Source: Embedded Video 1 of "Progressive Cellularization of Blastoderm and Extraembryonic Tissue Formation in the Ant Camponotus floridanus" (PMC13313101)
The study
The authors film living ant embryos to learn how the syncytial egg becomes a cellular blastoderm and how the extraembryonic tissues form and move.

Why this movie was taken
It is the general overview recording. Pre-cellularization embryos (0-12 h after laying) were injected with LifeAct-mCherry protein, which labels filamentous actin (shown in grey), so cortical actin and cell outlines can be followed. No other treatment is described. Three panels show different embryos: a, dorsal view; b, lateral view; c, ventral view. Anterior is to the left in the paper's figures, presumably here too. Confocal, 20x objective, 30-40 z-sections 2 µm apart, one time point every 10 min at about 20°C. The clock starts at 00:00 with no unit; it reads 12:50 in the last frame, but 438 frames at 10 min would span about 73 h, so it probably wraps. Panel b is blank in the last frame. White and yellow arrowheads appear; their meaning is not given. No scale bar is visible.

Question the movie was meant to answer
Where and when do cell outlines appear over the egg surface, and how do the cells in different regions look and move afterwards?

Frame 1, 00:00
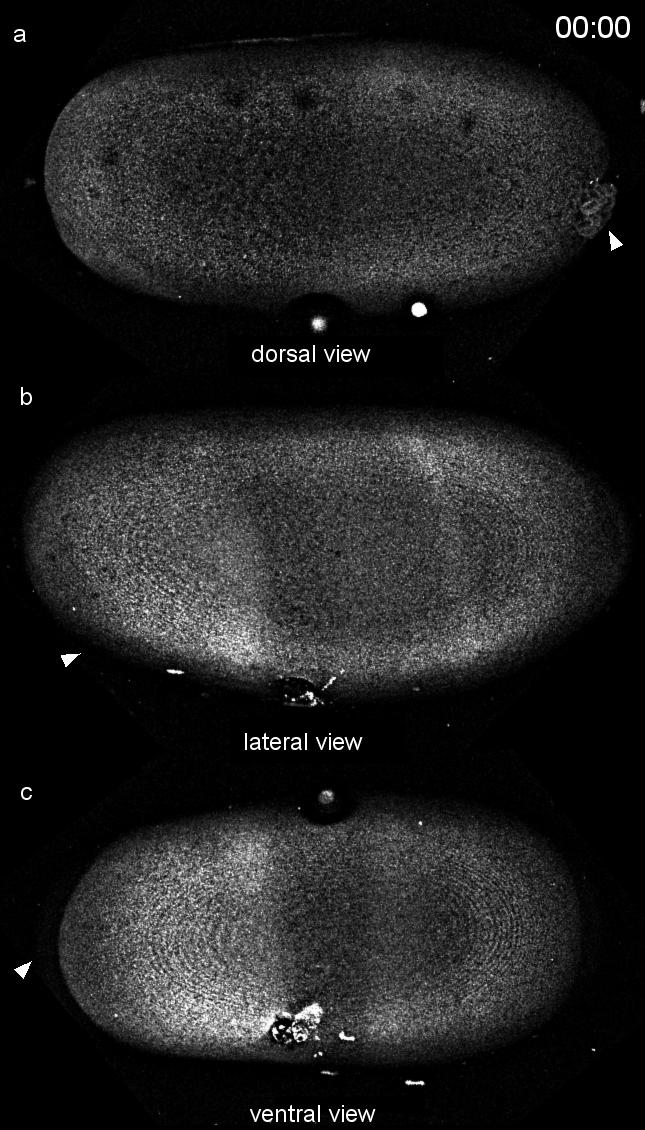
An ant egg begins as a syncytium: nuclei divide in shared cytoplasm around the yolk and move to the surface. In other insects, the cortical membrane then folds in between the nuclei, with actin lining the furrows, and divides the periplasm into a cellular blastoderm. Some of these cells build the embryo, while others become extraembryonic tissue that surrounds it or covers the yolk. Injected LifeAct-mCherry binds filamentous actin, so a cell should appear as an outline once cortical actin gathers at its borders. The three embryos test where this begins and how regional cell populations then diverge and move.

At present all three embryos appear uncellularized over nearly their whole surface: the cortex carries only fine, grainy LifeAct signal, without a cell mesh. The nuclei are unlabelled, so their number and position are unknown. The signal is stronger toward the ends than in the middle of the lateral and ventral embryos, perhaps reflecting regional cortical actin or uneven spread of the probe; the faint concentric rings probably come from z-sectioning, not from actin. The exception is a cluster of rounded outlines at the posterior end of the dorsal embryo. These may be pole cells, the germline precursors that form early in many insects, but extruded cytoplasm is also possible.

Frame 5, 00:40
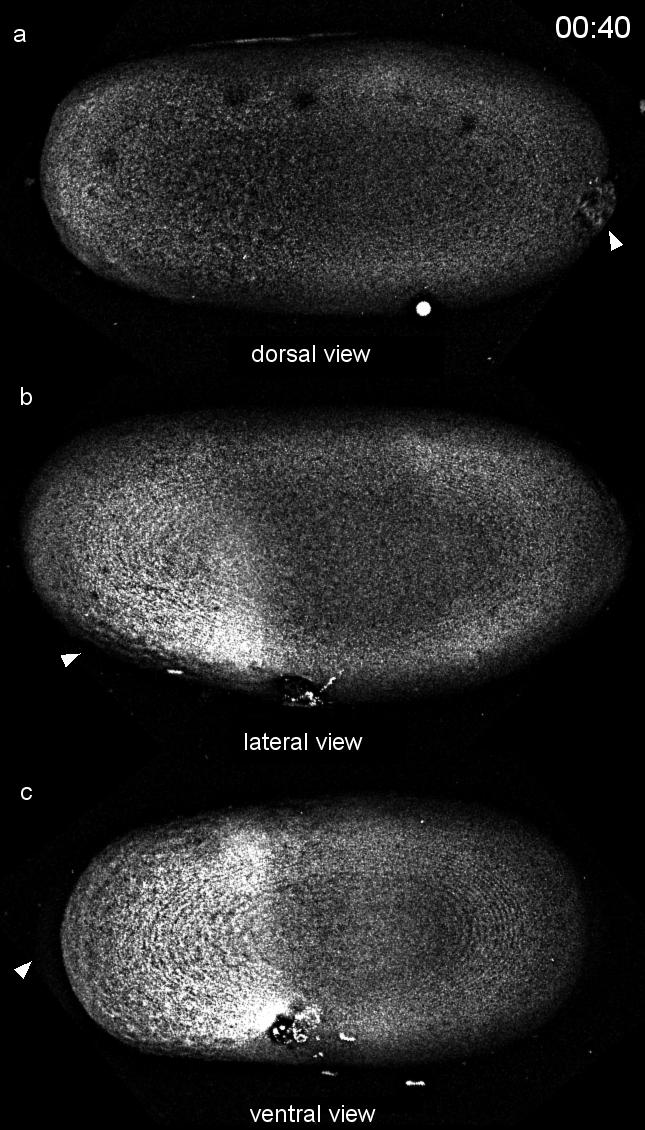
The anterior cortex of the lateral and ventral embryos is probably starting to reorganise its actin ahead of cellularization. LifeAct signal there rises steadily, and by 00:40 the fine grain coarsens and lifts into faint, cell-sized bumps separated by dark gaps, seen along the anterior margin of the ventral embryo and the anterior-ventral flank of the lateral one. In Drosophila, actin caps form over cortical nuclei before furrows extend between them, and young caps would produce this relief. I cannot yet follow closed cell outlines, so furrows are not established, and most of the anterior cortex is still only grainy.

The brightening itself is weaker evidence: it is strongest beside a mid-egg spot that may be the injection site, so spreading probe could contribute, and its abrupt posterior edge may partly be an image join. The relief is harder to explain by probe spread alone.

The posterior half stays finely grained, and the dorsal embryo changes little beyond slight anterior brightening. Its posterior cluster persists, still of uncertain identity.

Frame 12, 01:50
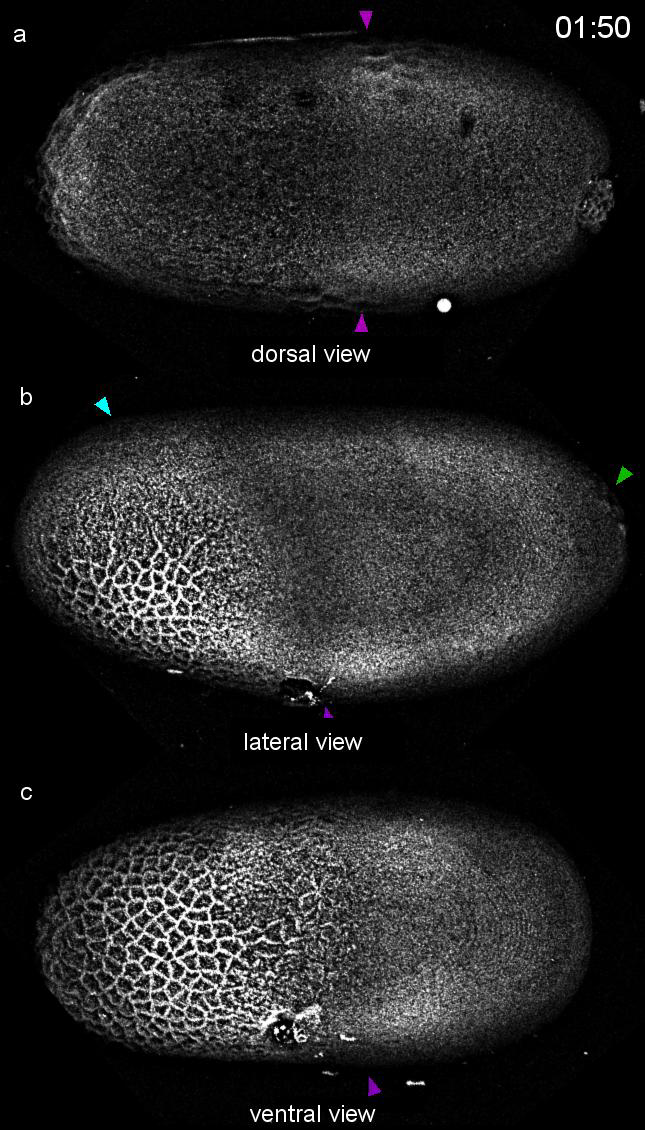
The anterior cortex is dividing into cell-sized territories. In the ventral and lateral embryos, LifeAct first marks rounded domes separated by dark gaps (00:50 to 01:20). It then shifts to their rims, and by 01:40 a continuous polygonal mesh has formed at roughly the domes' spacing. In Drosophila, actin-rich caps form over cortical nuclei in interphase and lose protrusions as furrows extend between neighbouring nuclei in metaphase [PMC12839969]; a similar sequence is likely here, with one unseen nucleus per dome. The faint bumps of 00:40 fit as the earliest caps.

Timing is regional. Domes lead at the anterior-ventral surface, then spread dorsally and posteriorly. A separate mid-ventral patch appears by 01:20 and forms broken outlines, so a single smooth wave is too simple. The dorsal embryo shows relief only at its anterior end and mid-egg flanks; a few contours mark the lateral embryo's posterior pole.

This surface view cannot show whether the cells are closed beneath; the mesh could still be transient syncytial furrows.

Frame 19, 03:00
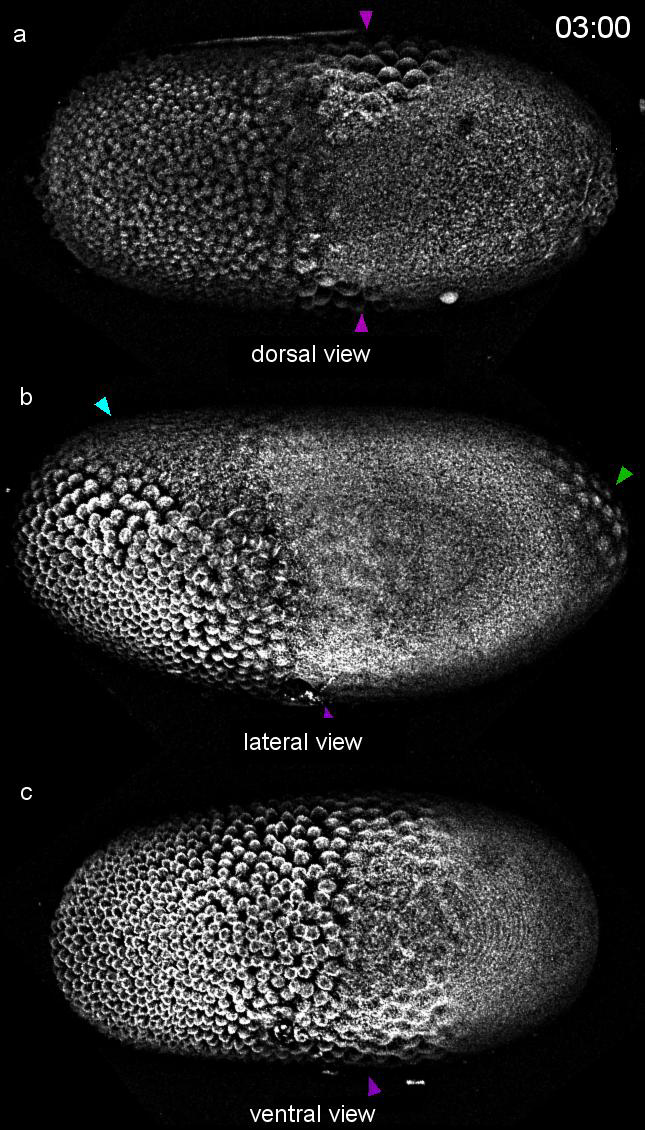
The anterior territories were transient. The 01:50 mesh loses continuity by 02:10, and from 02:20 smaller, more numerous domes replace it, so my reading of it as lasting cell boundaries is weakened. In *Drosophila*, syncytial furrows form at mitosis, retract, and give way to a cap over each daughter nucleus. A similar nuclear cycle is likely here, though no nuclei are labelled.

The rounds are regionally staggered. Ventrally, small, close-packed domes lie anteriorly, with larger ones separated by dark gaps toward mid-egg, perhaps a cycle behind. The dorsal embryo's anterior half gains small domes almost together from about 02:20, with no clear mesh first, whereas its mid-egg flanks form a separate patch of large polygons that round up by 03:00. Domes also appear at the lateral embryo's posterior pole from about 02:40, so activity starts at several sites.

Much of the posterior half remains grainy. The domes' basal closure is still invisible, so cellularization is not shown.

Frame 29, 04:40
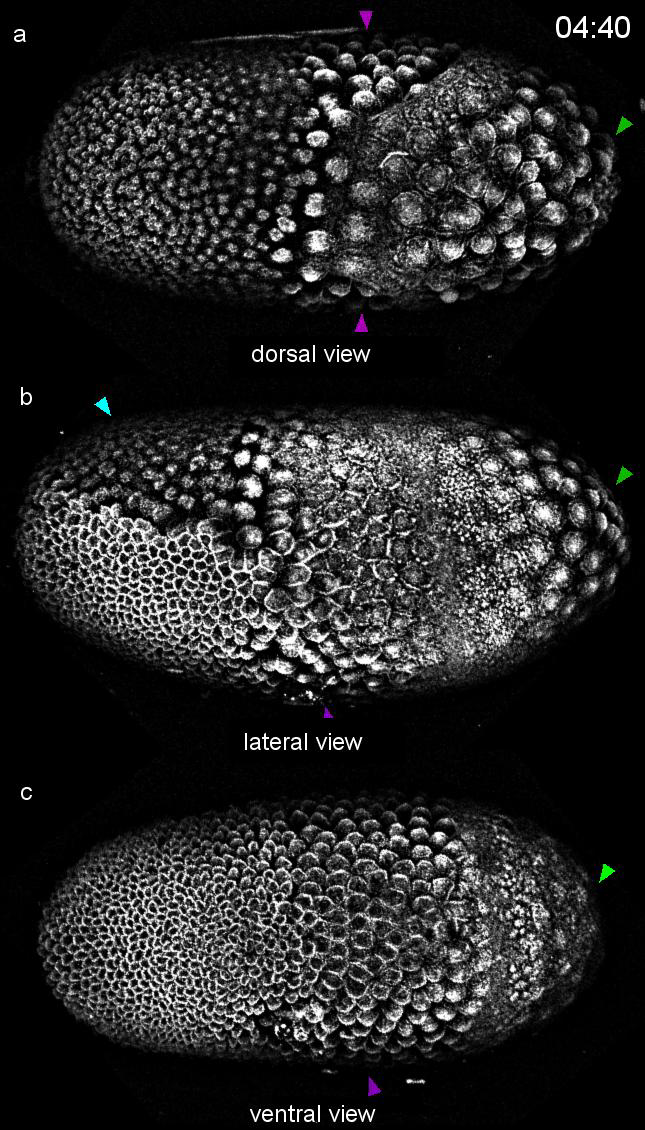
The egg surface is now separating into regions whose cortical territories differ in size, packing and timing. Anterior-ventral domes in the lateral and ventral embryos flatten against their neighbours into a polygonal mesh by about 03:20, without losing their borders in between, and the lateral mesh reaches its dorsal limit by 03:50. It persists to 04:40, longer than the 01:50 mesh, so these borders may be lasting, although a slower nuclear cycle would also fit. Dorsally the mesh ends abruptly against small domes separated by dark gaps, which remain apart in the dorsal embryo too. By analogy with other insects, the ventral sheet may be prospective embryo and the sparse dorsal population extraembryonic, but no fate is marked.

The posterior half is no longer quiet. Larger mid-egg domes extend back to a grainy belt in the ventral embryo, and large domes spread from the posterior pole in the dorsal and lateral embryos. The lateral mid-egg cortex gains faint, broken polygons only by 04:20 to 04:40. Low nuclear density could explain the large size. In Camponotus, posterior cytoplasm carries germ plasm and the endosymbiont Blochmannia, so some of these territories might become bacteriocytes. Basal closure remains unseen.

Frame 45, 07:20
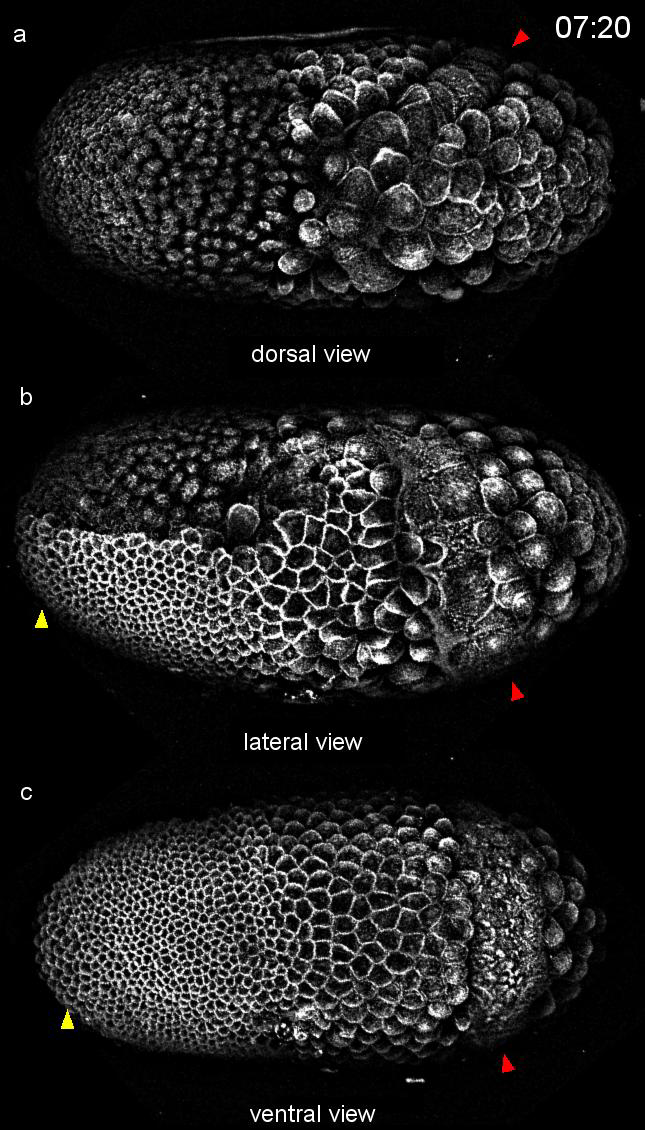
Much of the ventral and lateral cortex is probably becoming a stable epithelium, with actin-lined borders and cell size set by region. The anterior-ventral mesh now persists for over three hours in the lateral embryo without reverting to domes, weakening the slower-nuclear-cycle alternative. Behind it, the broken mid-egg polygons join into a continuous mesh of much larger cells by about 06:00 and hold to 07:20. Basal closure is still unseen.

Outlines therefore approach from mid-egg and posterior pole, leaving a grainy belt as the last uncellularized zone. The belt narrows, and in the lateral embryo its actin puncta give way to faint strands and broad, incomplete outlines by 07:20. Few nuclei there could explain the delay, but none are labelled.

Posterior domes in the dorsal embryo swell and press together, gaining clear rims. Anterior-dorsal territories instead stay small and mostly separate, against a sharpening edge of the ventral sheet. This fits a prospective embryonic/extraembryonic boundary, but fate remains a guess.

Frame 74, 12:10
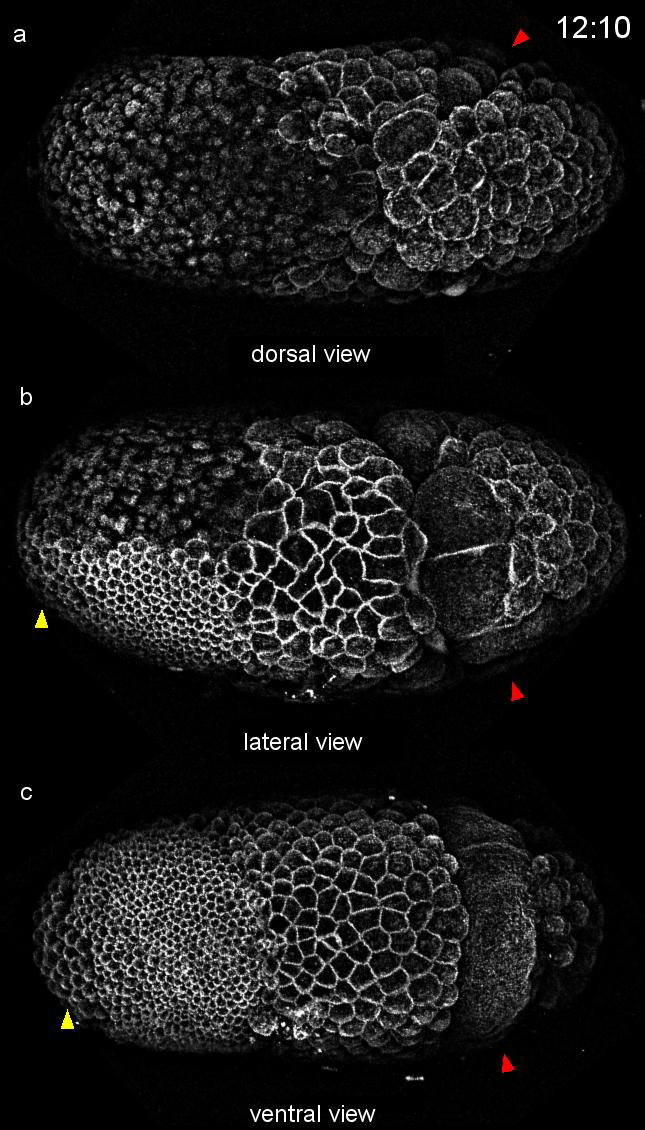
The posterior belt is resolving into a few giant cells. In the lateral embryo, loose actin strands gather by 08:10 around two broad domes. By 10:30 the strands between them have become one thin, straight border, which still holds at 12:10. This looks like two furrow walls meeting and tightening into a junction. The ventral belt loses its puncta and smooths, but without clear internal borders. Sparse nuclei would explain such large cells. These are now better bacteriocyte candidates than the posterior domes I suggested earlier, although no bacteria are labelled.

Mid-egg cells in the lateral embryo extend dorsally, closing the notch in their sheet by about 11:20 and taking in a previously isolated cell. Posterior domes flatten into a mesh, while their dorsal midline edge withdraws toward the posterior pole, by migration or sinking.

In the ventral embryo, small tightly packed cells now stand out from larger, rounder anterior-pole cells. This may be the embryonic primordium condensing away from extraembryonic tissue. Anterior-dorsal territories remain separate.

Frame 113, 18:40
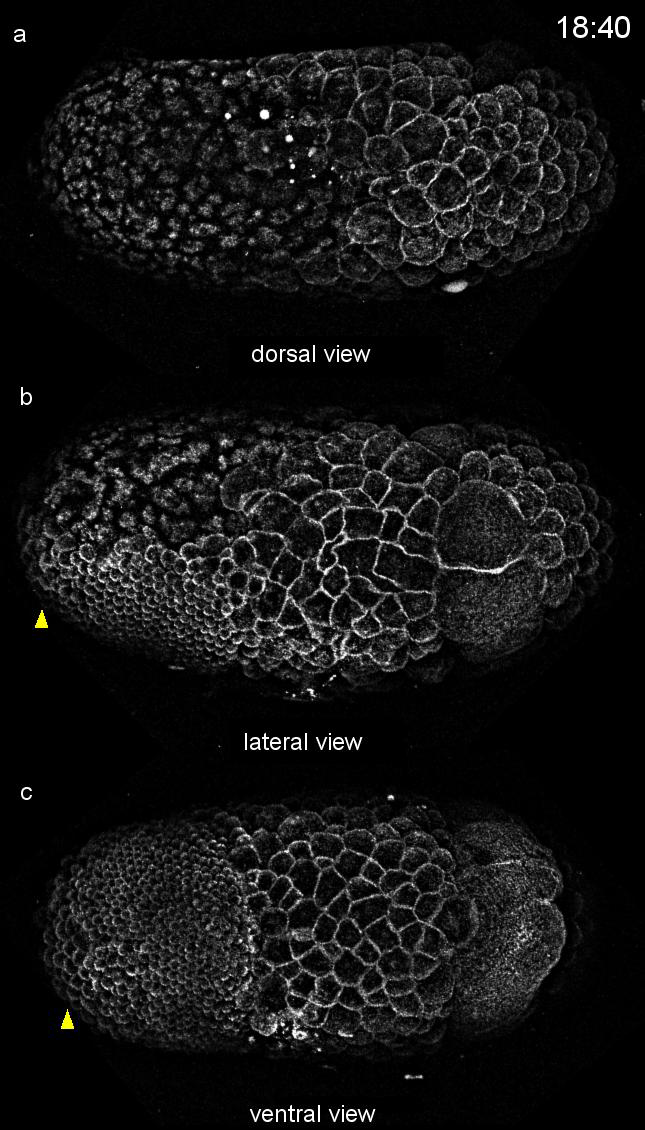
Most of the surface is closing into one continuous cell cover, while each region keeps its own architecture. In the lateral embryo, the mid-egg sheet shuts the gap to the giant cells by about 15:20. Its cells broaden and swap neighbours, so the sheet probably spreads by flattening and rearranging. The border between the two giant cells bends and brightens posteriorly without breaking, which supports a durable junction under tension. In the dorsal embryo, polygonal cells fill the midline space left by the retreating posterior domes, so by 18:40 the two populations form a single mesh.

In the ventral embryo, the belt extends to the posterior pole and the domes there pass out of view. By about 16:30 the belt is notched and crossed by contours, so it too holds a few giant cells.

The anterior-dorsal territories stay separate and, most clearly in the lateral embryo, turn irregular and lobed, quite unlike the ventral cells. A labelled companion section, apparently of the same lateral embryo, names cells in this anterior-dorsal region amnion, so they are probably extraembryonic; the lobes may be protrusions. The anterior-ventral cells look rounder again at their apices, without losing packing. The bright dorsal spheres from 14:20 may be extruded material, but their origin is unclear.

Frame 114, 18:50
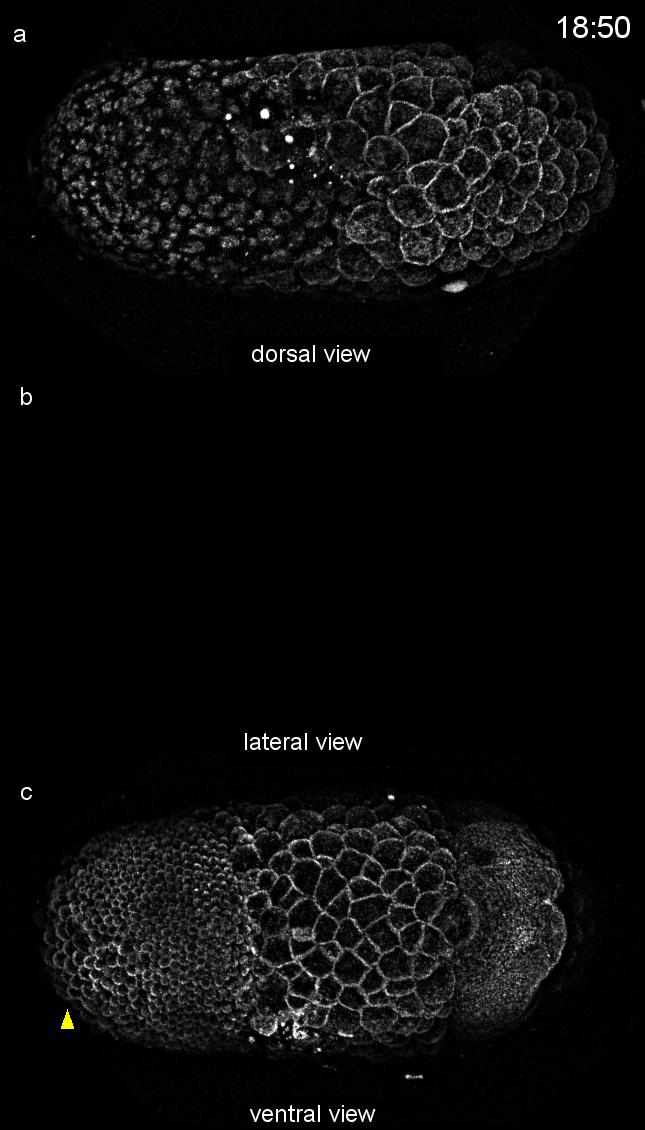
The cell cover keeps its regional layout over these 10 minutes. In the ventral embryo, the large mid-egg cells keep their borders and neighbours, the posterior giant-cell territory keeps its notch, and the small anterior cells stay tightly packed with rounded apices. In the dorsal embryo, the posterior cells remain joined in one mesh.

The anterior-dorsal territories also hold their state: their LifeAct patches keep the same mean size and lobed outline as at 18:40, and differ no more between the two time points than between other neighbouring ones. Their remodelling is therefore slow on this scale, and nothing here suggests sudden rounding or division.

The lateral embryo drops out completely between frames, which is a gap or end in its recording and says nothing about its cells. The giant-cell border can no longer be followed there.

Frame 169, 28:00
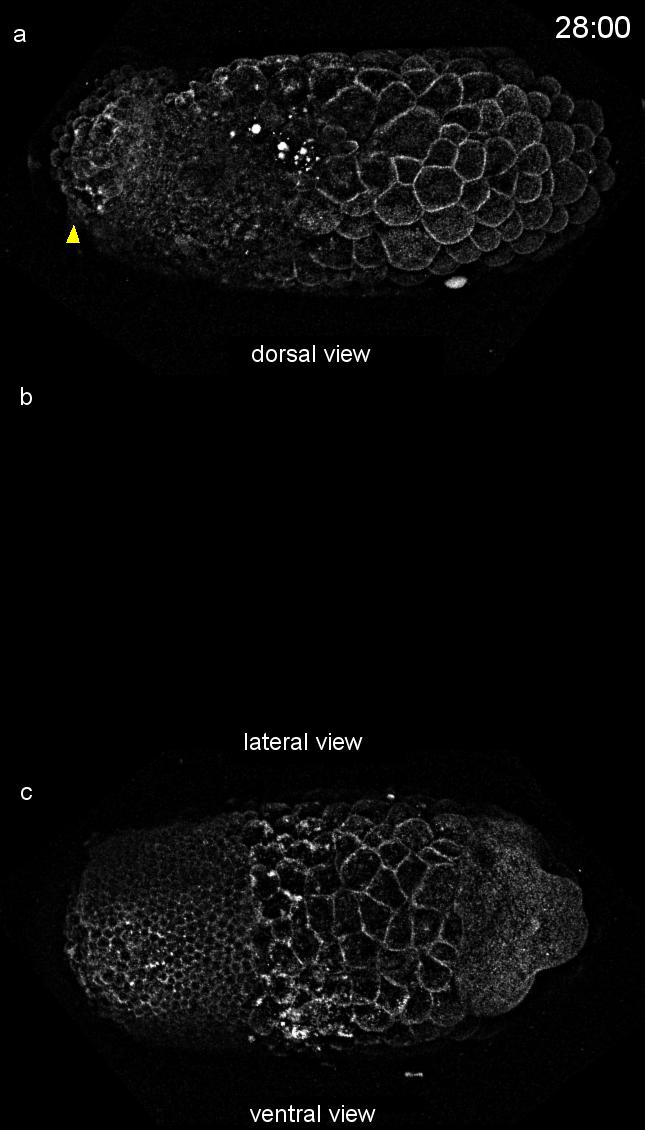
The prospective embryonic tissue is becoming a tighter epithelium while its surroundings reorganise. In the ventral embryo, the small anterior cells lose their rounded apices and form a fine honeycomb by 23:20, as expected when neighbours join and flatten together. Its edge with the mid-egg cells stays sharp.

The bordering mid-egg cells gather LifeAct into bright clumps, mainly from 23:20, while their outlines become irregular and partly break. They may be contracting, shedding material or starting to be overgrown; damage cannot be excluded. At the posterior pole, the giant-cell territory bulges into a lobe.

In the dorsal embryo, the lobed anterior-dorsal patches begin breaking into smaller pieces from about 20:50 and fade into fine grains by 25:00. Those cells may be thinning into extraembryonic cover or being displaced. Rounded outlines, faint at first, come into view at the anterior pole from about 22:50; by 28:00 they are actin-rich cells beside a finer-textured zone. This fits tissue moving over the pole onto the dorsal side, although egg tilt could contribute. They may match the larger pole cells of the ventral embryo, and so be prospective serosa, which in Tribolium starts as an anterior cap of the blastoderm [PMC7645651].

